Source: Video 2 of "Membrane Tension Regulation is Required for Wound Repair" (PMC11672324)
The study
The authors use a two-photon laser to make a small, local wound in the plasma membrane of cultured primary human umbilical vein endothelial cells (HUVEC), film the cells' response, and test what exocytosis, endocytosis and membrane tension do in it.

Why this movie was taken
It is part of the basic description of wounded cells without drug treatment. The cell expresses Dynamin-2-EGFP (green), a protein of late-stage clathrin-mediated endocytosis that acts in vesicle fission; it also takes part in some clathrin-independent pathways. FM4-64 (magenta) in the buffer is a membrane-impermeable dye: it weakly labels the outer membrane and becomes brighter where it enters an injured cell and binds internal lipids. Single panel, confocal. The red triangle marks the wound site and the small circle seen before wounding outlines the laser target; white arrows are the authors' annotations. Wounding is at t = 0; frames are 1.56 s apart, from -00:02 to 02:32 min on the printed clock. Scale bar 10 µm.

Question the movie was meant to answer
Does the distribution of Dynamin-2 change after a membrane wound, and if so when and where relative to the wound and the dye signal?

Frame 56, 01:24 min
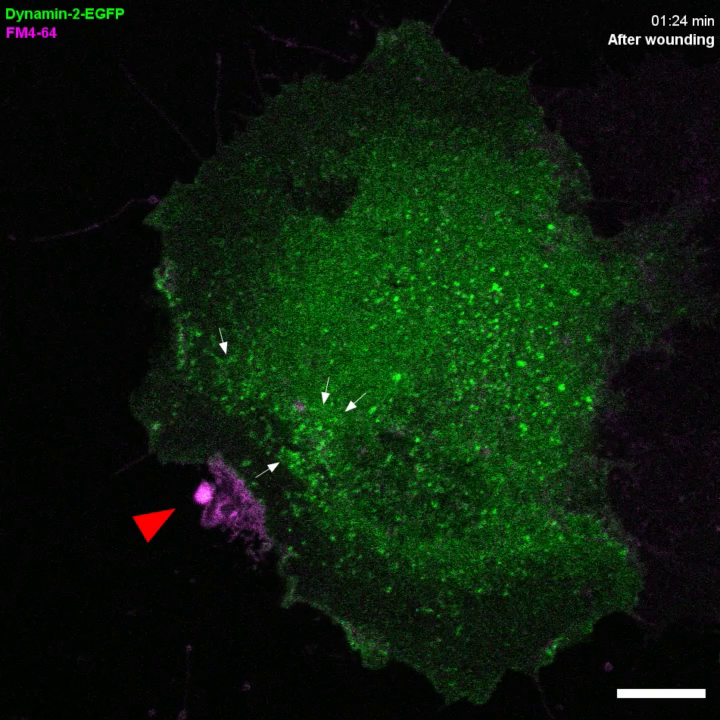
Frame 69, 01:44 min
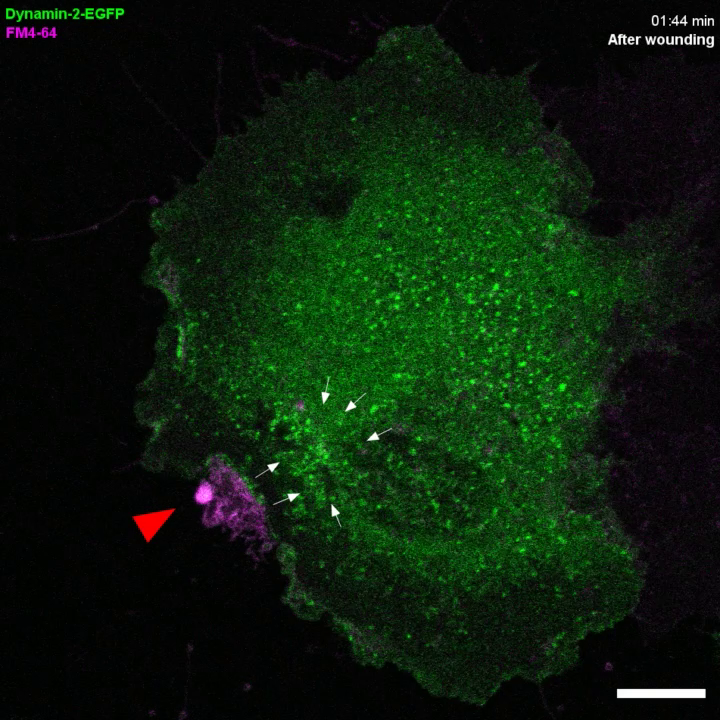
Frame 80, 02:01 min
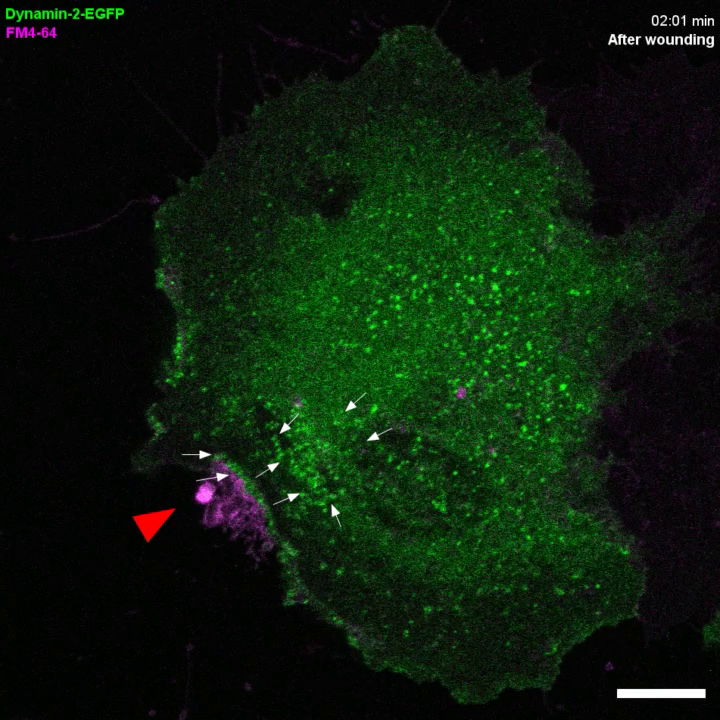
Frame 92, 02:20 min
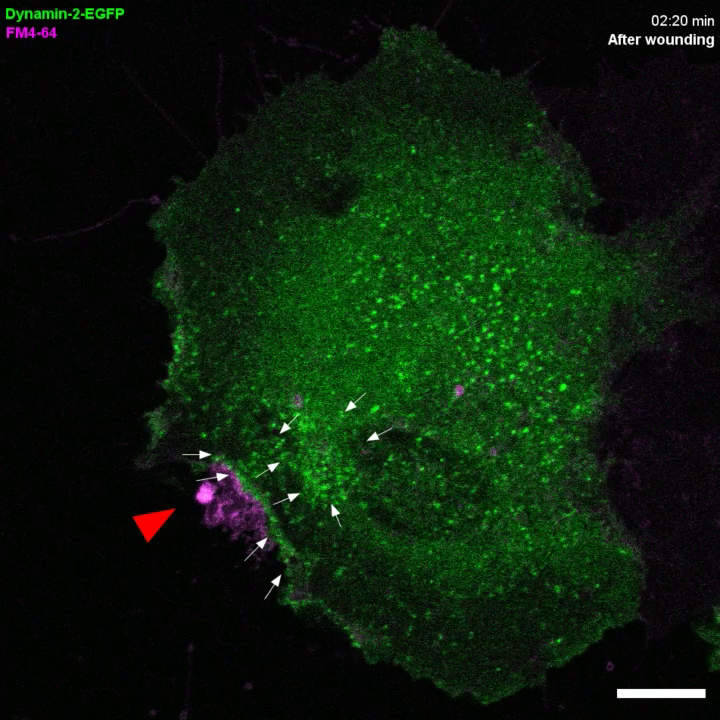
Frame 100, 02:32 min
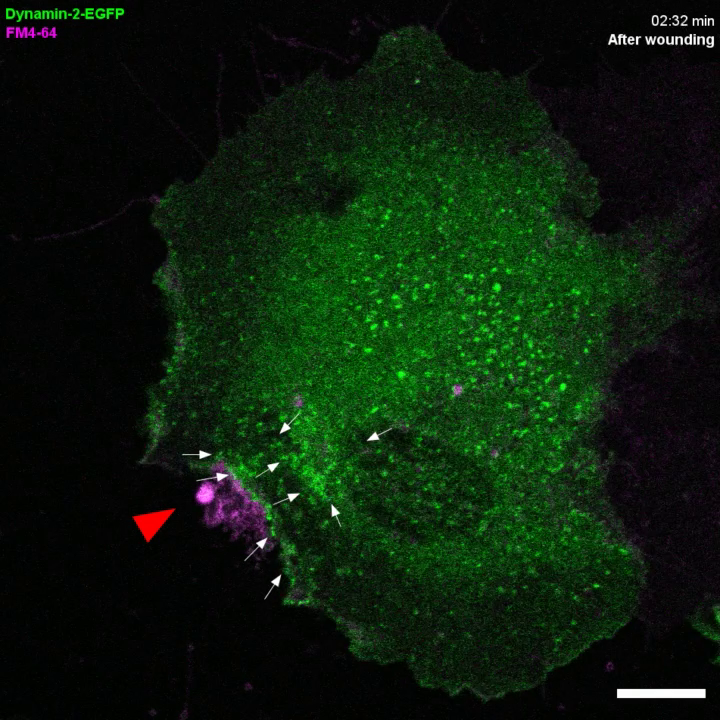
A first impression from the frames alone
A continuous Dynamin-2 rim forms between living cytoplasm and dye-filled lamella. Seen: a thin beaded line appears at about 01:30, thickens to a nearly continuous rim and joins the normal edge, while the dye-filled side stays poor in Dynamin-2. The dye network does not brighten in parallel. Inference: the cell may be making a new margin that excludes damaged lamella, so repair would be partition or amputation rather than refilling of the hole. Dynamin-2 could act there with actin or in fission of membrane links. A folded or thick edge is an alternative.

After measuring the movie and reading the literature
Dynamin-2 line forms beside a damaged cell edge
After a laser wound at its thin edge, this one cell pulls its cytoplasm back from the dye-stained patch, grows up to it again, and only later gathers dynamin-2 in a line along that border; whether the patch is really cut off was not tested.

What could not be tested comes first. Whether membrane or cytosol is continuous across the border needs a cytosolic marker in z, photobleaching or electron microscopy, and none is in these movies. The claim that the cell cuts off its damaged edge is therefore open, and part of the evidence speaks against it as a rule.

The Dynamin-2 rim itself is real in this one cell. Within the first frames green falls in the wounded lamella and dye enters; patch dye stops rising by about frame 30. From about frame 25 the cytoplasm draws back and leaves a dark gap beside the dye-filled network (green 7.0, against 3.4 outside the cell and 25-30 in lamella), and by frame 46 it has advanced to the network again. Dynamin-2 comes later: beads near frame 60, the middle stretch from about frame 75, a nearly continuous line from about frame 78. Edges elsewhere change little. The rim stands out less against its own surroundings than by eye, since nearby cytoplasm brightens too: the edge/inner ratio is 1.31 before wounding and 1.38 at the end.

Early loss of tagged protein from the wounded lamella occurs in all 4 other movies opened. Lasting loss occurs in only 1 of those 4, Video 1, where the patch stays dim behind a sharp border with some Amphiphysin-1 on it. Video 5 refills to most of its starting level (22 to 31-34), and Videos 4 and 6 refill in part. In the present movie, too, patch green rises at the end while dye is steady, so the patch may not be empty.

Dynamin-2 as the agent that seals or severs is unlikely here, because dye arrest and withdrawal come some 45 seconds earlier. The best reading is that late endocytic proteins gather on a re-formed and partly thickened edge. Thickening has support: AP-2 and Dynamin-2 rise together in Video 4 and Fig. S2G. On the free edge away from the network Dynamin-2 rises 2.9-fold and dye 1.5-fold, which speaks against folding alone.

The paper marks this line as puncta and reports late Dynamin-2 near wounds in Figs 1, 2, S1 and S2. What remains new is the order of withdrawal, re-advance and line formation in one cell, and the question whether some wounded edges are abandoned.

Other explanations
1. Folded or thick ruffling edge alone (25%). For: in Video 4 and Fig. S2G AP-2 and Dynamin-2 brighten together in a band that becomes a solid blob; in Video 6 the fold is bright in TfR, a membrane protein, as well, though the red is near saturation; edge/inner ratio here hardly changes. Against: on line c, away from the dye network, green rises 2.9-fold and dye 1.5-fold (38 -> 111, 28 -> 41, frames 40-100); dye is an imperfect membrane control.
2. Ordinary clathrin puncta that happen to line the border (8%). For: beaded start and the authors' reading; Fig. S1B also shows a scattered row. Against: nearly continuous line.
3. Dynamin-2 seals or cuts off the patch (about 2%). Against: dye arrest and withdrawal come some 45 s earlier; the patch is not seen to leave.
4. Bleed-through or display artefact (<2%) for the rim. Against: patch dye flat from frame 30 while rim green rises two- to threefold. For patch green it is a real problem.

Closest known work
Nearest paper opened: PMC11672324 (source). Same: late Dynamin-2 near the wound, dye delineation. Left as new: the local sequence of withdrawal, re-advance and then a nearly continuous line, in one cell. PMC10161044 (opened by keyword): same cells and laser; endosome exocytosis and convoluted vesicular membranes at wound edges by CLEM; no passage found on cytoplasm leaving the patch. Abstracts only: PMC6491720 (annexin A7 and ESCRT-III in repair), PMC13762749 (ESCRT-III ring around large wounds in C. elegans epidermis; ring at a wound border, other protein and cell), PMC10667805 (focal injury inhibits endocytosis; early endosomes needed).

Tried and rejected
Frame duplication, drift and bleaching. Dye bleed-through as source of the rim. Cell-wide edge brightening. Lasting exclusion as a general rule: rejected after Video 5 was measured and refills. Least-dyed pixels of the patch as a bleed-free test: inconclusive, they still hold dye of 43-51 and green rises late. Video 6 as membrane control: TfR near saturation, cannot decide. Failed scripts: checks. A check reopened an open movie. Five searches (31, 32, 33, 38, 39), open-access titles and abstracts only, gave no paper on a Dynamin-2 rim.

